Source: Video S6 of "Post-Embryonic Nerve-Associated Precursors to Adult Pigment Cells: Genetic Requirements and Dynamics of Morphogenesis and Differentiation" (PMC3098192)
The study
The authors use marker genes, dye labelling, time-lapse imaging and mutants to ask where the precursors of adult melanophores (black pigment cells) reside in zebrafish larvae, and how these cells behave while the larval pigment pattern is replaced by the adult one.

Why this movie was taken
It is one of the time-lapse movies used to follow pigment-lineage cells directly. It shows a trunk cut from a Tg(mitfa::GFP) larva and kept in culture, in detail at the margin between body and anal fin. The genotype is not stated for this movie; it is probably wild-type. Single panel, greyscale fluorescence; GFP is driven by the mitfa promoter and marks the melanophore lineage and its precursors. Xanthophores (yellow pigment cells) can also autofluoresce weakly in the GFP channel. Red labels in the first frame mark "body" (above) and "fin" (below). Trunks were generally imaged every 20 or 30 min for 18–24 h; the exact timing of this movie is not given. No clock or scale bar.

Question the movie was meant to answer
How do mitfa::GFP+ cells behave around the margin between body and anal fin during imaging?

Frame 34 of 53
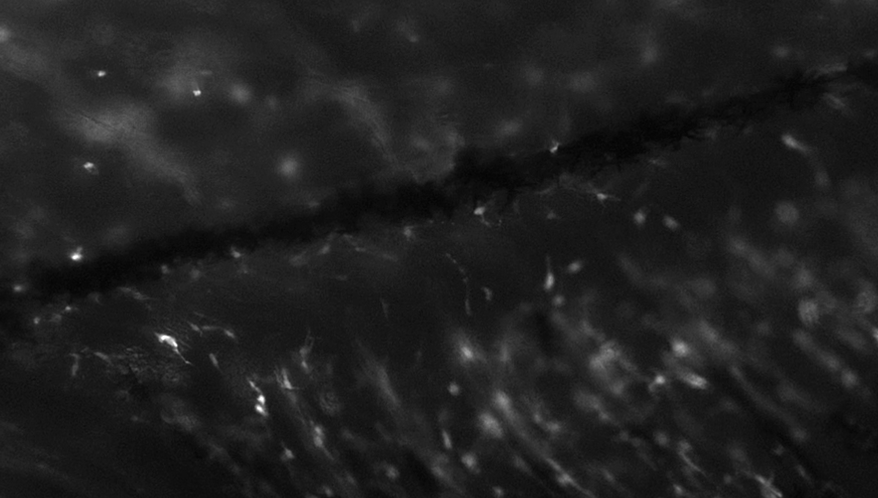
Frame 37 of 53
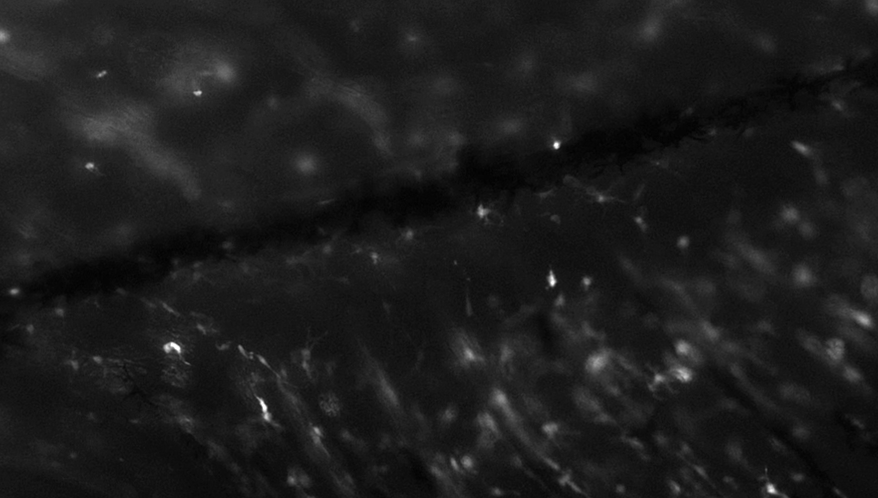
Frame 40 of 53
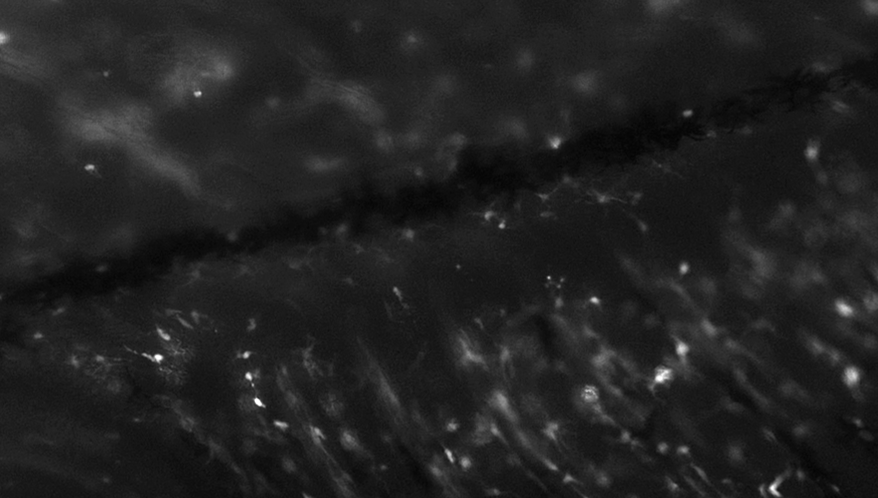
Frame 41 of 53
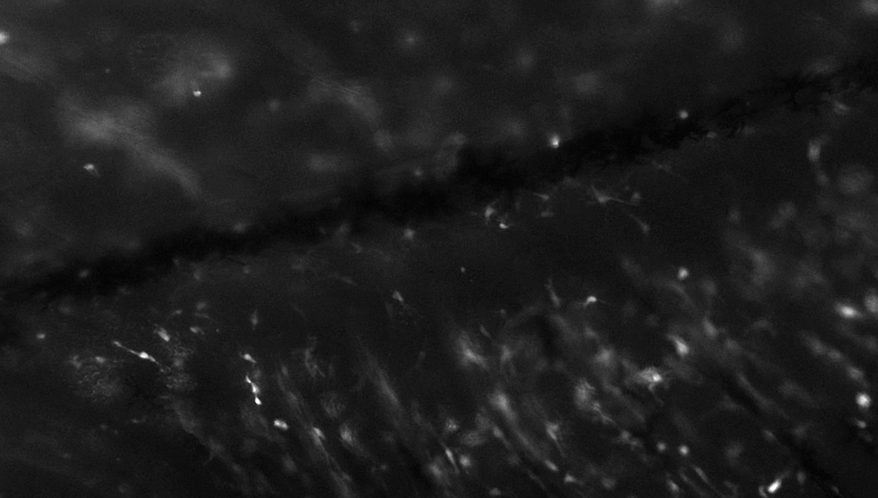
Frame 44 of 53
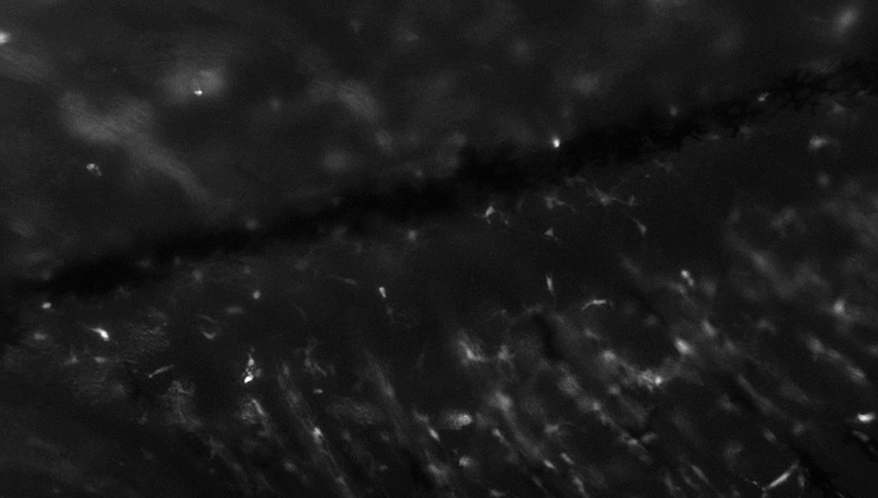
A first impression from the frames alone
A GFP+ cell crosses the margin backwards, from fin to body, then parks at the flank-side edge. Seen: a small labelled cell gathers at the band's fin-side edge (about 33-34), stays visible over the melanin (35-40), reaches the flank-side edge by 41-42 and then barely moves to frame 53. Established: fin and body pigment precursors are usually considered as cells dispersing outward from body sources. Inference: the margin can be crossed inward, and the cell may lie superficial to the melanophores or pass between them, because melanin does not hide it. The abrupt arrest suggests a local stop cue or preferred substrate at the flank edge. Its blur and round shape leave identity open: it could also be a xanthophore-lineage cell or a macrophage carrying GFP debris.

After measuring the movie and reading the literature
GFP cell crosses fin margin towards the body
One small glowing cell (1 of 3 spots followed on the black pigment band) crosses from the fin-side edge to the body-side edge and stays there, but it was never seen out in the fin, its type is unknown, and the paper already says such cells move between body and fin.

First, what could not be tested: depth, fin origin and cell type. The movie has one focal plane, no single-cell label and no immune marker.

During the larval-to-adult change, precursors of adult pigment cells wander over the flank and into the fins. The claim is that one labelled cell went the other way at the anal fin margin and then stopped.

The movement is real, for 1 of 3 spots followed on the melanophore band. From frame 34 to 53 it can be followed in every frame. It lies at the band's fin-side edge at frame 34, over the melanin at 35-40, reaches the flank-side edge at 41-42, and then shifts only about 5 pixels by frame 53. Drift is at most 2.4 pixels. A second spot ran along the band without reaching the flank; a third went from mid-band to the flank side, but is faint at frame 48.

Nothing shows that the cell came from the fin: 0 of 3 spots was traced back into it. This one appears at the band's fin-side edge at frames 23-26, brightens in place and sits there for 8 frames. It could have emerged from under the band, from the body, and gone back over the top. At frames 32-33 it also breaks into pieces before becoming one rounder body. The paper shows fragmentation in dying cells, so a phagocyte carrying debris is possible.

That it lies superficial to the melanophores is favoured, not proven. It stays visible over melanin and its signal recovers beyond the band while its width grows. Against this, its signal falls by about a third at frames 36-37, the fin edge loses sharpness throughout, and the cell sits in a notch of the band at frames 39-40.

A general stop cue is not supported: 1 of 3 spots followed at the flank edge parks there. Another ran along it and into the flank by frame 21, and a third slid along it in frames 49-52. The parked cell had paused just as clearly at the fin edge. Pause-and-go motility is enough.

Video S5 showed no inward crossing by eye, at lower resolution; Video S16 is too crowded to judge.

The authors' caption for this very movie says it shows cells moving between body and fin, without direction. Figures 8 and 9 do not list the fin as a source. Searches found no paper on single return crossings. What is left as new is the path of one cell: a real but minor example of reported wandering.

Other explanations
1. A cell from the body beneath the band that surfaced at the fin-side edge at f24-26 and went back over the top (about 40% for its origin). For: it brightens in place with no track from the fin. Against: not seen under the melanin; rising into focus or an increase in GFP looks the same. This undermines 'fin to body' but not the crossing.
2. Macrophage with GFP debris, or dying-cell fragments (about 20%). For: fragmentation at f32-33, then a round body; a neighbour at about (478,206) also breaks up; the paper shows death by fragmentation (Figure 7E). Against: total flux does not decay after f34 beyond the dip over the band, and the body stays compact for 20 frames. No immune marker.
3. Xanthophore-lineage cell (about 15%). The paper says xanthophores are larger, less motile and weakly autofluorescent; A is small and at first bright.
4. Amoeboid skin metaphocyte seen by autofluorescence or leaky expression (about 5%). For: rounded, highly motile skin cells exist. Against: no reason to be GFP bright.
5. Tracking swap or focus artefact (less than 5% for f34-53; about 10% for f31-34). A is isolated over the dark band and drift is under 2.5 px.

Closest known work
Nearest: PMC3098192 (opened), the source; the same movie is captioned as movement between body and fin. Left as new: only the direction and path of one cell (inward over the melanophore band, with pauses at both edges).
PMC3420941 (opened at passages): mitfa:GFP cell migration measured in explants, including a cell going from dorsal to ventral; no fin margin in the passages read.
PMC7237208 (opened at passages): highly motile amoeboid skin cells in 22 dpf zebrafish; bears on the non-pigment rival; mpeg1 reporter, no pigment band.
PMC4764569 (listing only): xanthophore-lineage projections to melanophores; a different event.
Six searches gave no paper on a single fin-to-body crossing in the listings; this is a limited search of titles and abstracts.

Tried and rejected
A bright spot at about (553,187) on the flank edge further right sits near there from frame 1, so it is not a crosser.
B goes from (164,268) f34 to (150,263) f36, then a spot travels along the band to (79,277) by f42 and (52,277) at f43 if it is the same one; it counts against a regular inward crossing.
C appears mid-band at (137,264) f43; a faint spot at (128,255) f42 may be its source. It is faint at f48 and on the flank side at f49-53.
The automatic B track in a check jumped to fin-edge cells after f36 and was discarded; the E track jumped at f17. My static reference spot at (197,137) could not be fitted. Video S5 loops after frame 64, so only frames 29-64 were used. Body-to-fin crossings were not counted, so no ratio of directions is claimed. Other flank-edge spots further right were listed but not tracked, so the counts are of followed spots, not of all cells.

